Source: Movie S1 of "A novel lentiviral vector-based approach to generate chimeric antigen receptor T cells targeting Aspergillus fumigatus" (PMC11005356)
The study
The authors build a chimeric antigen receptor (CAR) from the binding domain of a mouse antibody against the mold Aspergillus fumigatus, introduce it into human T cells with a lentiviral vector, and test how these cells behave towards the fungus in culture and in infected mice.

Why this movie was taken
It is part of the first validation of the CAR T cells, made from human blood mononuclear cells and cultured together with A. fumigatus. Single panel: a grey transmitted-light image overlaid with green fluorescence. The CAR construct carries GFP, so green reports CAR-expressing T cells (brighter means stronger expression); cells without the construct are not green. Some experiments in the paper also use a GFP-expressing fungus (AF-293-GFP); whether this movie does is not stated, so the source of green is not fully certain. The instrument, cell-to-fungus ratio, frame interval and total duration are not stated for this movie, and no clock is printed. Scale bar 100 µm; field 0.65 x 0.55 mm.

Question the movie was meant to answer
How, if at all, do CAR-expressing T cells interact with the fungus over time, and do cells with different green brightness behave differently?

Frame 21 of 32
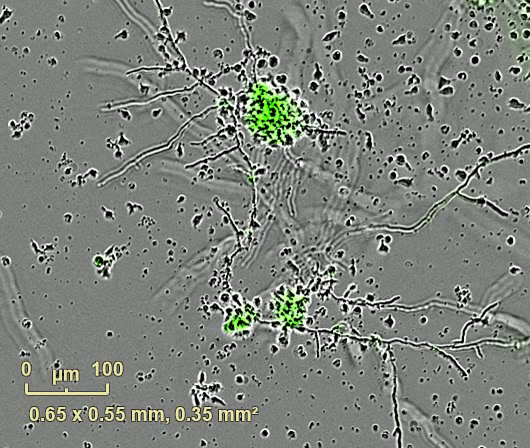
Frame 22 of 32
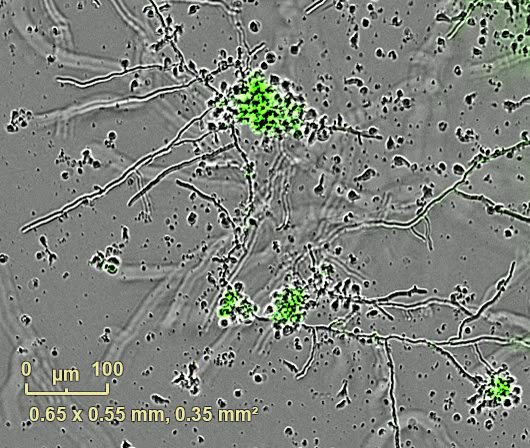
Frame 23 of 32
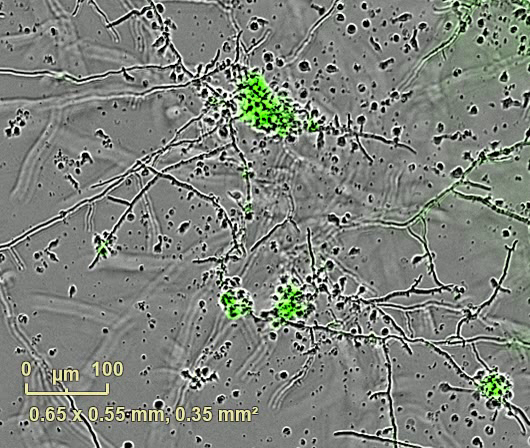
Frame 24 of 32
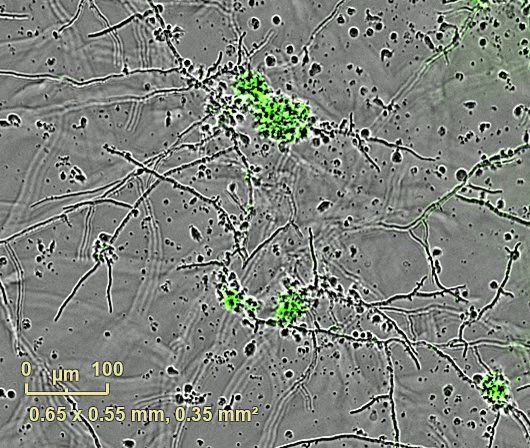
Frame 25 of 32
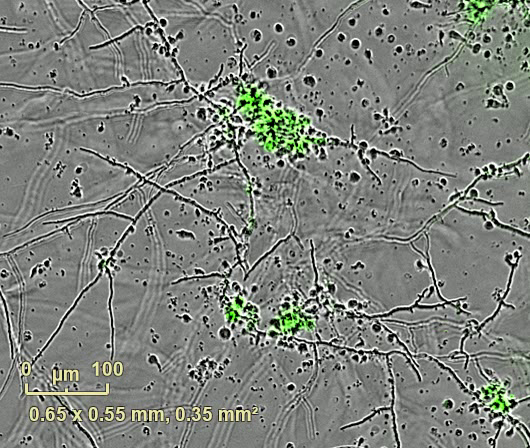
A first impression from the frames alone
CAR-bright cells stay packed together while GFP-negative cells do most of the coating of hyphae. Seen in the frames: the strongest GFP stays in one cohesive mass that stretches and tightens, while the cells beaded along neighbouring filaments are mostly without detectable GFP. If the CAR mainly drove binding to the hyphal wall, bright cells should be over-represented along exposed filaments. Inference: CAR-bright cells may adhere to each other more strongly, through activation-induced integrin adhesion, tonic CAR signalling, or shed fungal antigen bridging CARs. They would then be sequestered from most of the fungal surface. Low-CAR or untransduced cells may attach by other routes. Alternatives are that the compact mass hides a dense fungal core holding the bright cells, or that dim GFP falls below detection. This bears directly on whether brightness changes behaviour.

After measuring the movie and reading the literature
Bright CAR T cells clump on fungal foci
In one movie, most green signal sits in a few compact T-cell masses, and about nine in ten cells detected along neighbouring fungal threads show no visible green; but the paper's figure from the same time-lapse shows that the movie hides dim green and that a fungal thread runs through one such mass, so the pattern does not show that bright cells are kept away from the fungus.

The visual pattern is real; the sequestration reading is not supported, and the tests that would decide it (fungus-free well, non-binding CAR, T-cell marker, depth sections) do not exist for this movie.

What is seen. In seven frames of one movie, 279 of 309 cell detections along hand-traced hyphae, outside the masses, had no detectable green. A few large masses held 70-83% of the green above row 350. An earlier figure of at least 94% came from a calculation error and is withdrawn. The upper mass stays cohesive from frame 14 to 31 and stretches from aspect ratio 1.2 to 2.6 between frames 18 and 31, but does not tighten.

The missing comparison is with free cells. If bright cells were held away from hyphae, single green cells should be scarce there. They were 30/309 near hyphae and 5/191 away from them. This does not show under-representation. Nor does it establish enrichment: no single frame is significant and one is reversed, frames 22 and 31 alone give p=0.36, and bare hypha passes the same threshold at 4-5% of pixels.

The source paper then changes how the movie must be read. The conidia express GFP too. Fig. 3B shows the lower cluster of this movie with its GFP channel alone (matched by eye to). A green hypha runs through that cluster at 12 h, and dim cells and whole hyphae are visible that the movie leaves grey. Dark cell bodies take up little colour in the overlay. So cells without visible green may be dim as well as untransduced, and the one cluster that can be checked contains fungus. For the upper mass, hyphae emerging from its margins suggest the same, but that is inference.

The best account is close to the authors' own: bright cells cluster early at fungus, dim cells arrive later or not at all. GFPbright cells are only about 23-27% of the product, so most cells available to coat hyphae are dim or untransduced. What remains beyond the paper is a single-movie count, limited by the display.

Self-adhesion may still contribute: green-centred rosettes precede visible hyphae, single green cells are fewer than the product would predict, and 4-1BB CARs can aggregate through ICAM-1. Engaged T cells can also recruit others. Neither mechanism was tested here.

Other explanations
1) Bright cells adhere to each other and are sequestered from the fungus (first reader). FOR: cohesive masses hold 70-83% of green; rosettes precede visible hyphae; 4-1BB CARs can aggregate through ICAM-1 (PMC11291893), and this CAR contains 4-1BB; few single cells are green although about a quarter of CD3+ cells in the product are GFPbright (Fig. 4B). AGAINST: a hypha passes through the one checkable cluster; single green cells are not rarer on hyphae than among free cells, though that difference is not significant frame by frame. Self-adhesion as a contributor about 25%; true sequestration about 8%.
2) Display threshold and overlay alone. FOR: near-black pixels in boxes around the bright mass average about 5 units of green excess whatever their surroundings; Fig. 3B shows dim cells and hyphae the movie hides. AGAINST: masses remain much brighter than coating cells in the GFP-only panel. Very likely a contributor; about 12% as the whole explanation.
3) Green in masses is mainly fungal GFP. FOR: GFP-expressing conidia, green hyphae in Fig. 3B. AGAINST: masses look brighter than the hyphae in the same panels and consist of rounded lobes of cell size. About 5% as the main source.
4) Engaged CAR cells recruit other T cells by soluble signals. Known elsewhere (PMC7669268); untested here; compatible with the best reading.

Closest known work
PMC11005356 (source; passages opened): nearest. Same movie; early bright clustering and late or absent dim targeting are reported. Left over: one movie's count that 279/309 hypha-associated detections lack visible green, limited by the display; not a mechanism.
PMC11291893 (passages opened): 4-1BB CAR T cells form ICAM-1-dependent aggregates in culture without antigen engagement. Same costimulatory domain and clumping; no fungus, no sorting by brightness.
PMC7669268 (passages opened): CTLs and CAR T cells engaging targets recruit other T cells irrespective of specificity, partly by CCL3/CCL4. Similar in having non-specific cells at the target; tumour masses, no fungus.
PMC3991377 (not opened; search abstract only): Dectin-1 CAR against Aspergillus germlings.

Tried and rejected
First blob detector found too few cells. Automatic hypha mask missed many hyphae and labelled hypha-bound green cells as free; replaced by hand traces. Its green-share figure of >=94% was a calculation error and is withdrawn (corrected). First cluster-shape script returned no output; rerun in a check. The raw green channel is dominated by the phase image, so green excess was used. A CAR-driven enrichment of green cells on hyphae was considered and not claimed: repeated cells, no significant single frame, one reversed, and hyphal green. Figure files were not available to Python, so frames and Fig. 3B were matched by eye.

